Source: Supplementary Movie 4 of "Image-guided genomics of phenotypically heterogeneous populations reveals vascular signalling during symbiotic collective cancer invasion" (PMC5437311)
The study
The authors grow spheroids of human H1299 lung cancer cells in a 3D matrix, pick out living cells by photoconversion, sort and expand them into separate lines, and compare the lines. "Leader" cells were taken from the front of invading chains, "follower" cells from behind them.

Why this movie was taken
It is part of the basic description of the purified lines; parental, leader and follower spheroids were filmed the same way. Here one spheroid of purified follower cells, with no drug treatment mentioned, is embedded in Matrigel. Green is Dendra2 targeted to the plasma membrane, which outlines the cells; it is not an activity reporter. Live confocal, 10x objective, 488 nm laser, one panel. Methods give one image every 10 min, starting about 6 h after embedding. The printed clock spans 10.5 h, although the caption says 8 h. Whether frames are single planes or projections is not stated. Scale bar 100 µm.

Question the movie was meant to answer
Do cells of a pure follower spheroid move into the surrounding matrix during filming, and if so, how far and in what pattern?

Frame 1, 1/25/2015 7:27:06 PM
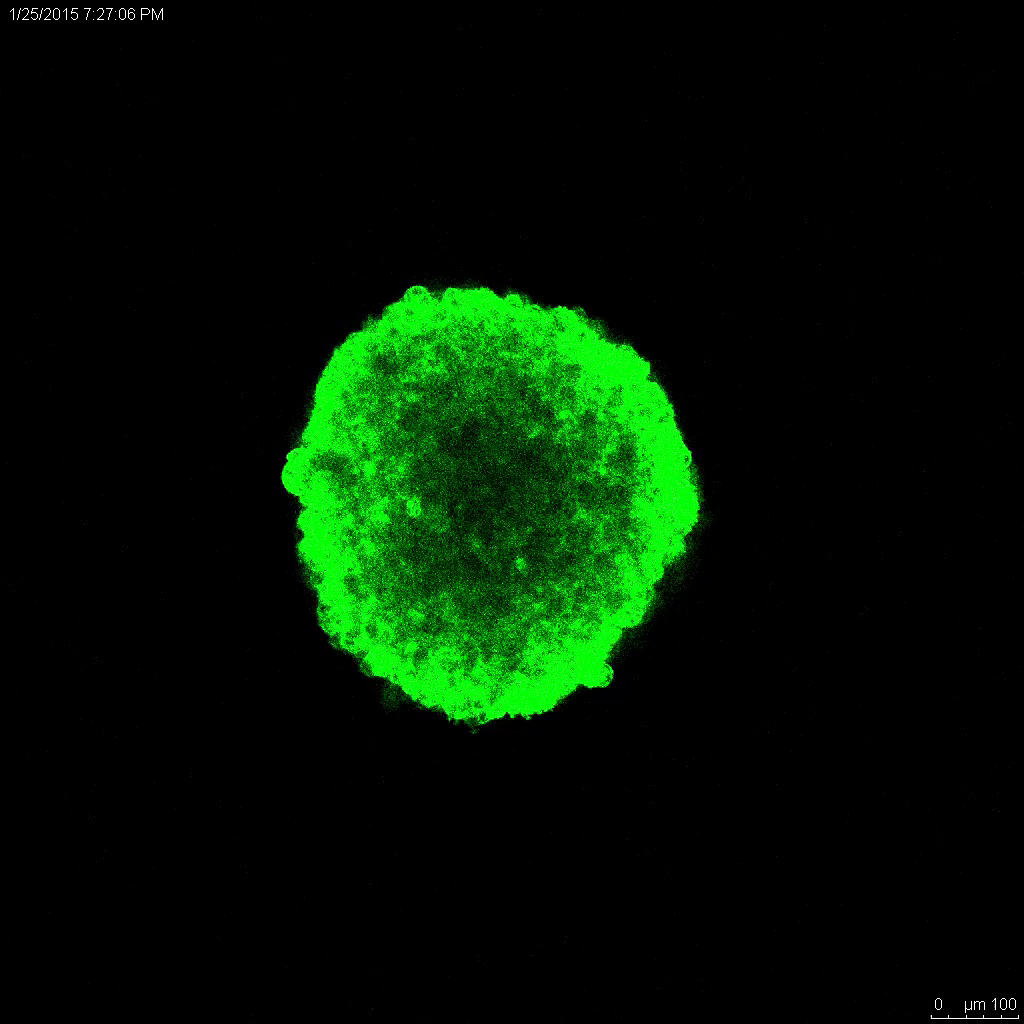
The follower cells are packed into a cohesive ball roughly 450–500 µm across, and about six hours after embedding they have sent no chains into the Matrigel. Matrigel is a laminin- and collagen IV-rich basement-membrane gel. To enter it, a rim cell must grip the matrix through integrins, extend actin-driven protrusions, pull with actomyosin, and open space by deforming or digesting the gel, while adhesion to neighbours either holds it back or lets it draw them along. In other work on collective invasion, specialised front cells often do this path-making and the cells behind use the track. The movie therefore tests what cells selected from behind the front do when purified leaders are not supplied.

For now cell–cell cohesion seems to dominate: membrane Dendra2 shows a nearly continuous, gently scalloped margin, with no elongated protrusions or separated cells resolvable at this magnification. A few rounded cells or large blebs bulge from the rim, which could be loosely attached, dividing or dying cells, or early attempts at exit; one frame cannot decide. The dim centre probably reflects poor light penetration through dense tissue, so it is not evidence of a necrotic core. The smooth edge is the baseline against which any invasion can be measured.

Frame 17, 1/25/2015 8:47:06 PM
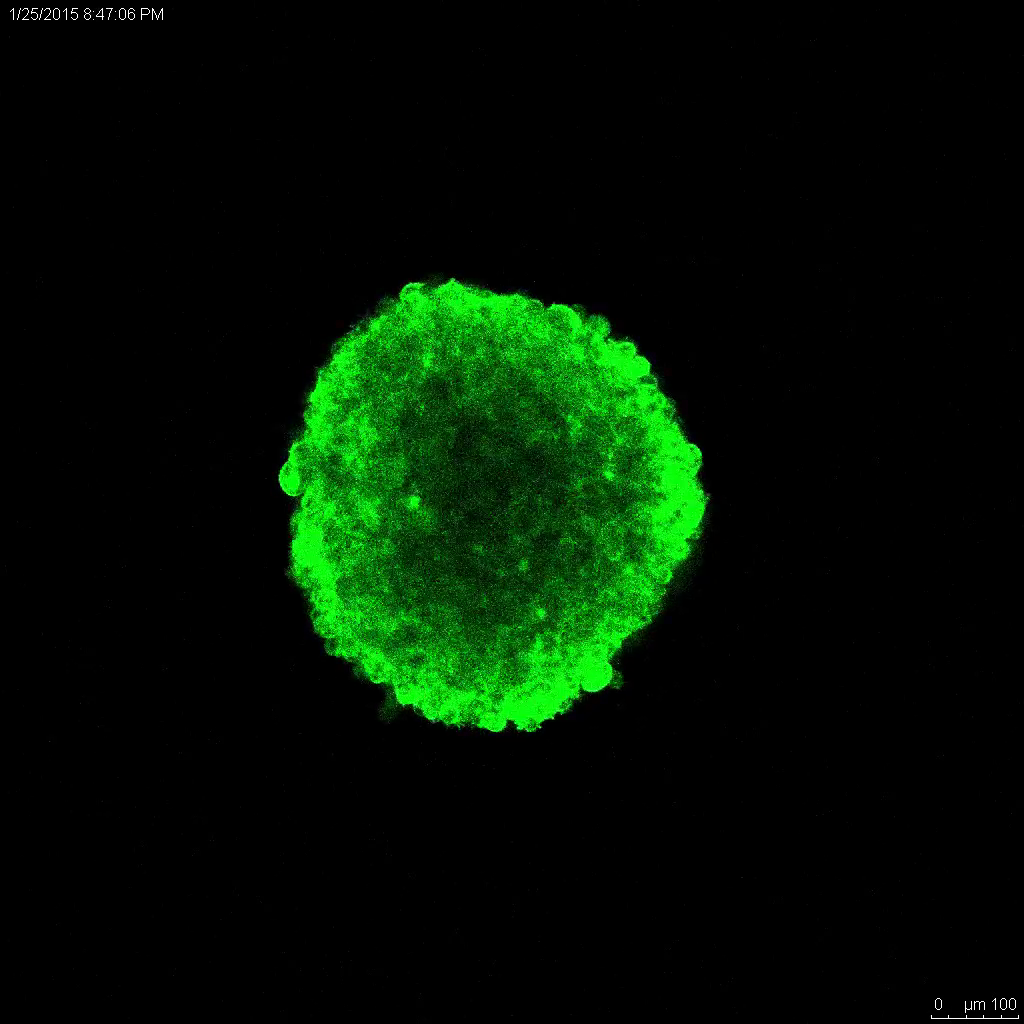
The follower cells are still holding together as a ball, with rim cells easing outward slightly but none leading an advance into the Matrigel. Over 80 minutes the margin moves out by about 6 µm on average, well under one cell diameter. The gain is lopsided, 8–10 µm along one side and only 2–5 µm on the opposite side, partly because the whole ball shifts about 3 µm that way. Invasion would be expected to start as narrow sites, so this broad spread points more to rim cells rounding up or loosening their packing, or the whole ball relaxing or settling in the gel. Tissue well inside the rim also moves outward, by up to about 5 µm, which favours the whole mass widening. Proliferation could probably supply only about half of this in the time, and a small focus shift could contribute.

More rim cells now stand out as separate rounded domes, which suggests local loosening at the surface, though the dimmer membrane Dendra2 also makes single outlines easier to see; bleaching or focus could explain that dimming. The two large bulges persist on well-separated flanks and stay attached. One of them rounds into a smooth dome over this interval. Ordinary blebs retract within minutes, so these are probably whole rounded cells, and neither has extended into the matrix.

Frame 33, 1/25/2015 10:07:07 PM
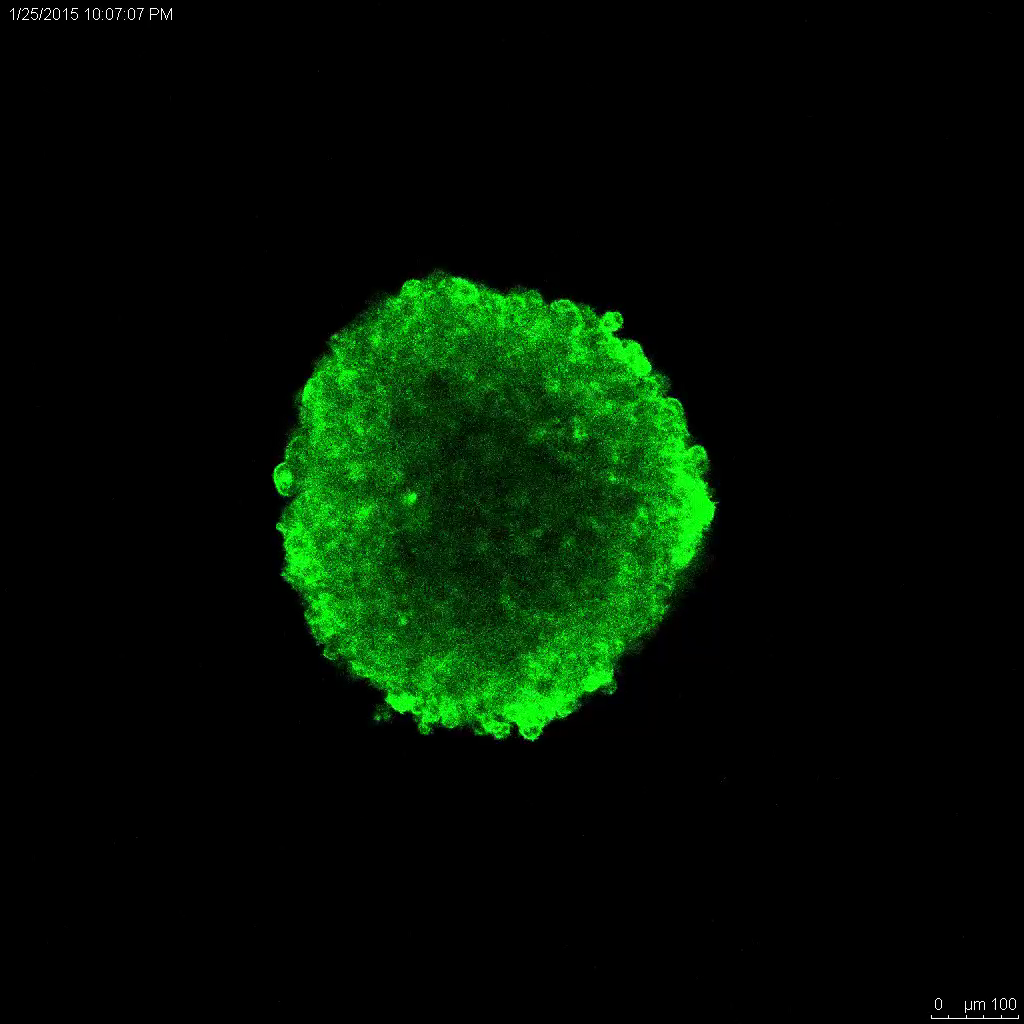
The follower rim is turning over individual cells without starting an invasion: cells round up, probably divide, or settle back, but none pulls neighbours into the Matrigel. The clearest case is on one flank, where a shallow dome rounds by about 9:07 PM into a smooth sphere nearly 30 µm across. It stays spherical to 9:37, stretches into two lobes by 9:47, and at 10:07 shows as two touching ring outlines, still attached. That order and pace fit mitotic rounding, elongation and cleavage, so division is the best reading, although membrane Dendra2 shows no chromosomes and a blebbing, dying cell is not excluded. One of the two large bulges, present since filming began, subsides gradually between about 9:07 and 9:57 PM and leaves smaller, irregular outlines; re-spreading, shrinkage or a shift out of the imaged depth could each do this. The other bulge persists on a narrowing contact, so its adhesion to the ball may be weakening.

The margin spreads about another 7 µm, roughly 13 µm since filming began and still less than one rim-cell diameter. Many rim cells show as separate rings, which supports surface loosening, but loosening alone evidently does not give them the traction or path-making needed to advance.

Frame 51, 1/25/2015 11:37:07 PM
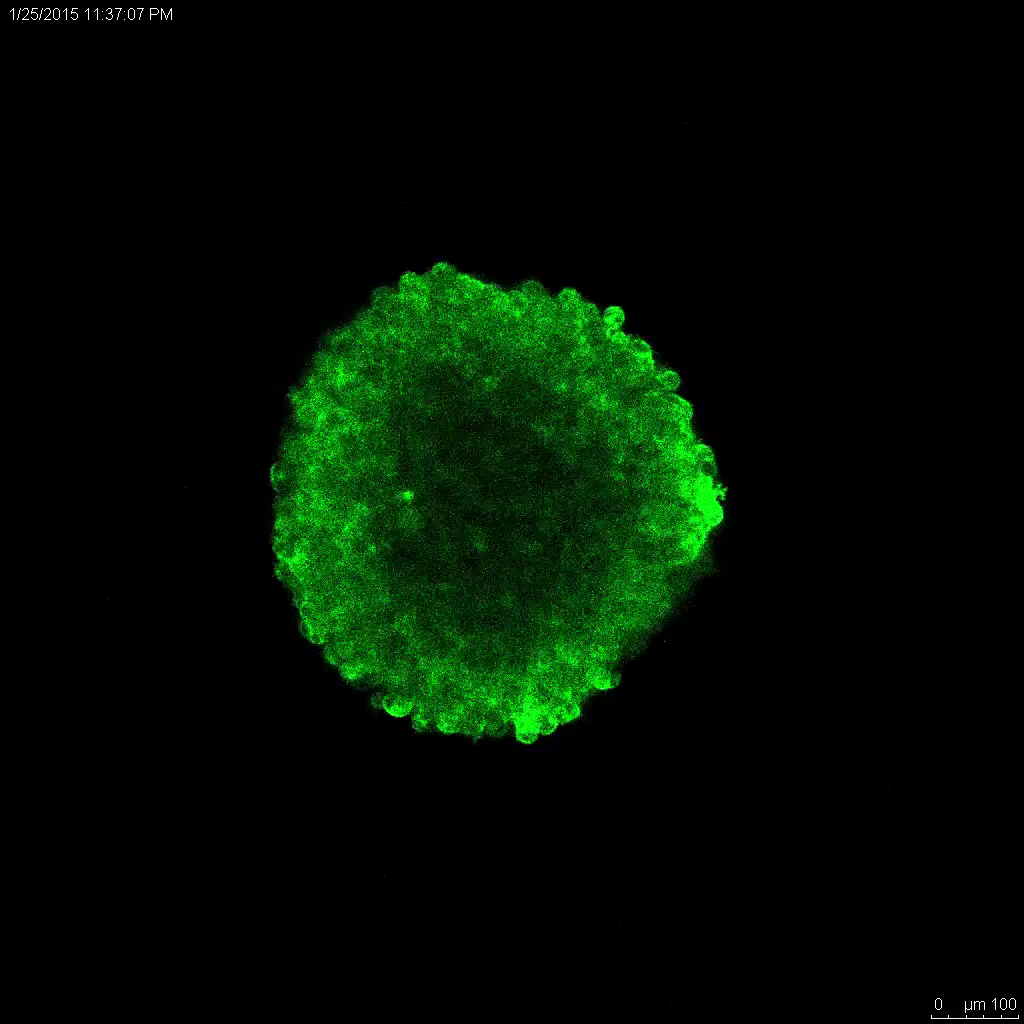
The follower spheroid is still widening as a unit, with no cells leading a path into the Matrigel. Over 90 minutes its edge advances roughly 5–12 µm on most sides, adding up to perhaps 20–30 µm since filming began. A bright spot about halfway to the core shifts outward too, by less than the nearby rim. One landmark is thin evidence, but it suggests the whole ball is relaxing or flattening, probably with some growth, rather than rim cells crawling away.

The rounded cell on one flank, whose narrowing contact I read as weakening adhesion, is now nearly flush with its neighbours as the rim comes level with it. It has been kept in the group, so detachment now looks unlikely.

On the opposite flank, a bright cluster grows a small ragged edge from about 10:57 PM. This could be short protrusions testing the gel, blebs or fragments of a dying cell; it spans only a few micrometres and draws no followers behind it.

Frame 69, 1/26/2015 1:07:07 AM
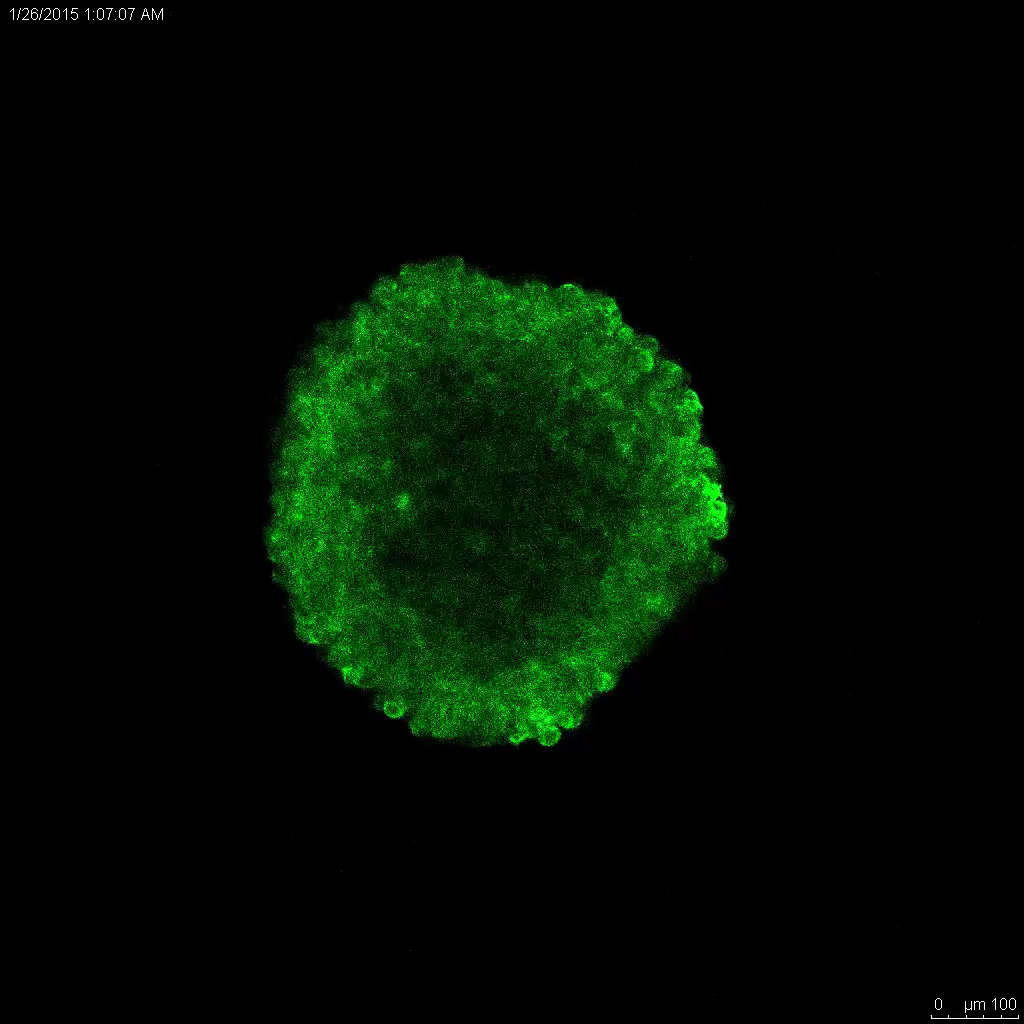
The follower cells remain one cohesive mass that keeps widening at a similar or slightly slower pace: over these 90 minutes most of the margin moves out about 3–9 µm, with no strand entering the Matrigel. Inside the ball, tissue also moves outward, by about 1 µm near the core and about 4 µm closer to the rim. That graded movement is what relaxation or growth of the whole ball would give, and crawling by rim cells alone would not. The bright spot moves out about 7 µm, more than even widening predicts at its depth, so that cell or fragment is probably also shifting among its neighbours.

Individual cells keep changing shape within the group. One protruding rounded cell settles nearly level with its neighbours by about midnight, while another still bulges but stays attached. The bright cluster with the ragged edge gains no reach, making a sustained invasive protrusion less likely; its fine projections could still be blebs or debris from a dying cell.

Beside that cluster, a dim, blunt lobe becomes clearer from about 12:27 AM. It could be a few cells pushing out together or tissue entering focus, but it is short and broad, not a chain.

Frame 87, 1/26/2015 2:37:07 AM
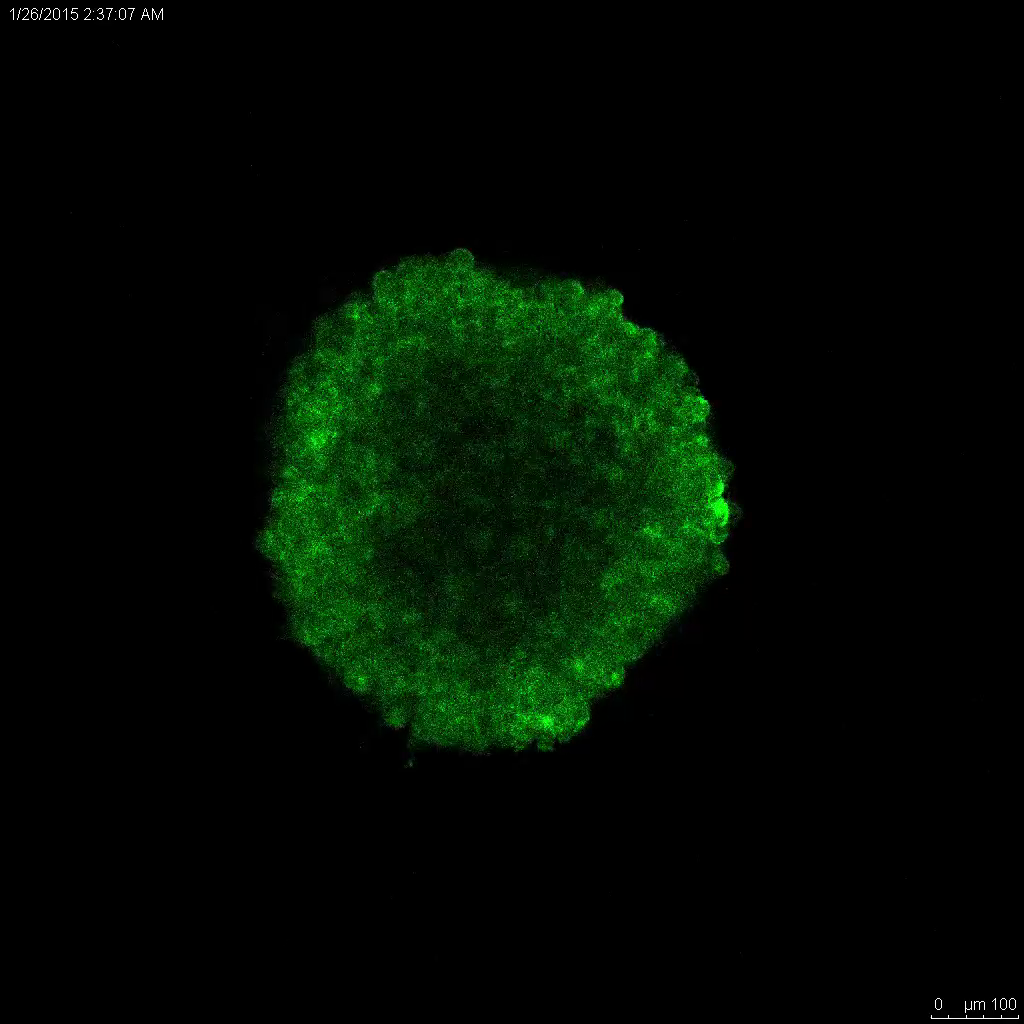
The follower ball keeps widening at its edge, and its rim now shows the first feature that could be a probe into the Matrigel. From about 1:57 AM, a faint, thin process extends from a notch in the margin and gains a brighter tip. By 2:07 it reaches about 45 µm from its notch, only about 25 µm beyond the rim on its other side, and it has not lengthened further by 2:37. It appears beside a rounded cell that flattens back into the rim. A rim cell's actin-based protrusion pulling on matrix is possible, as is a membrane tether or debris; no cell body has followed it. On another part of the rim, a cell rounds into a clear dome by about 2:17 and stays attached.

Elsewhere the margin advances about 4–9 µm, without chains. From about 1:30 the tissue inside moves outward much less than before, roughly 2 µm near the rim and almost none deeper, so the edge may now be loosening or spreading more on its own; dim tissue outside the sharpest focus could add to the apparent edge. The interior bright spot drifts outward faster than the nearby rim, then fades after about 2:07, so it is moving within the ball or through the imaged depth and cannot test whole-ball expansion.

The blunt lobe I noted now looks more like one rounded cell than several pushing together, and it gains little ground. The neighbouring bright cluster becomes more compact, perhaps a dying cell condensing, though membrane Dendra2 cannot show viability.

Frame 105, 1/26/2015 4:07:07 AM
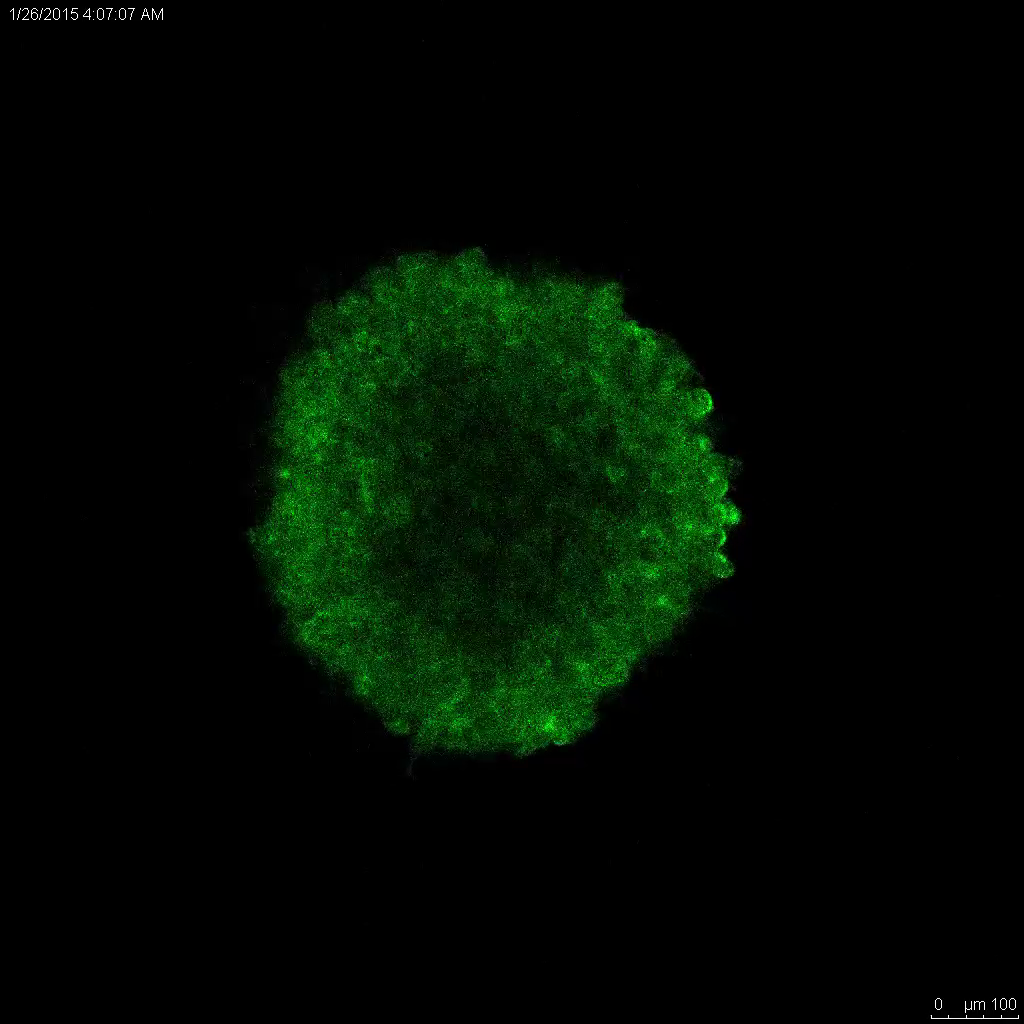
The follower cells still hold together as one mass, and the only long process reaching into the Matrigel has gained little and drawn no cell after it. The thin process persists for about two hours. It shortens a little until about 3:17 AM, then extends in a new direction at 3:27 and forks at its tip by 3:47, reaching about 35 µm beyond the adjoining rim, perhaps 10 µm farther than before. That lifetime makes a brief bleb unlikely, and the turning and forking fit an active thin protrusion better than debris, though a tether swinging through focus could look similar. If it is a protrusion, it has not led to cell-body movement or an opened track.

Expansion is slow and uneven: most of the edge gains about 2–7 µm, while tissue inside moves out only 1–2 µm. One rounded rim cell notches its smooth outline by 2:47, throws up ragged projections about 15 µm tall at 3:07, and is low again by 3:27; vigorous blebbing during division or death would fit such a brief burst. Another cell rounds into a distinct dome from about 3:27 and stays attached.

The bright cluster dims and separates into several small rounded outlines. This weakens my condensing-cell reading; it could be several rim cells or a dying cell breaking up.

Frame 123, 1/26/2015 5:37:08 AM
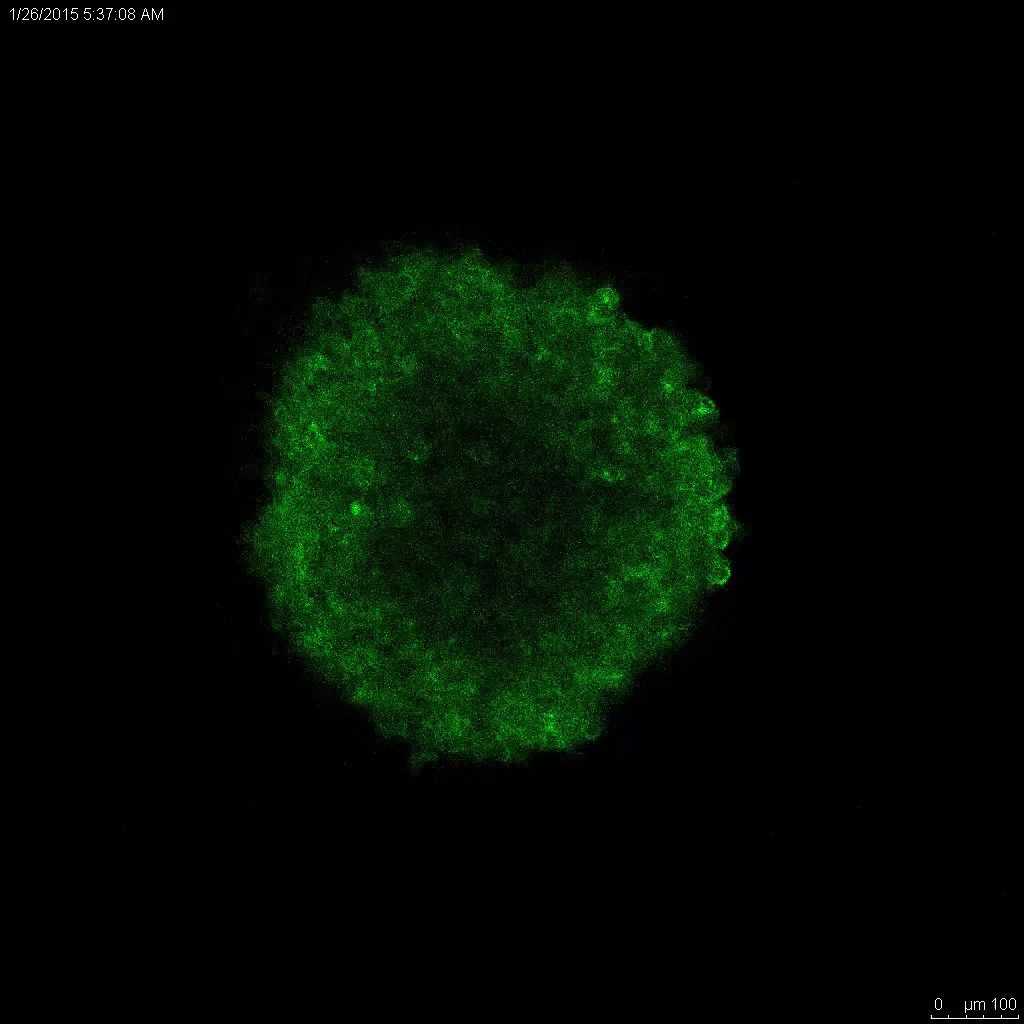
The follower spheroid is still widening slowly at its edge, and its cells still open no path into the Matrigel. The outline gains about 6 µm on average over 90 minutes, close to its earlier pace. The gain is uneven: the half of the margin that includes the thin process moves about 8–10 µm, and much of the rest 1–5 µm. Tissue inside moves out by less than about 2 µm, so this late gain is mostly at the surface, from rim loosening or spreading, or from dim tissue outside the sharpest focus. The thin process gains no reach: its outer part thins and breaks up after about 4:27 AM, while its base broadens into a short, blunt stub as the rim catches up. A rim cell may be moving into its base, or the process may be retracting, but no strand has formed.

From about 4:57, a second fine spike reaches about 15 µm from the outlines left by the bright cluster and is still faintly present at 5:37; tiny spikes on the far side of the ball are shorter. At the rim, attached cells keep rounding: a new ring-like cell emerges at one corner of the margin, while the dome that formed after 3:27 AM becomes less prominent. Shape change alone is evidently not becoming migration.

Deeper in, a compact bright spot appears by 4:27, drifts roughly 10 µm outward, then steadies and shrinks. It could be a dying-cell remnant, a rounded cell or the earlier landmark returning to focus, so it is weak evidence of internal movement.

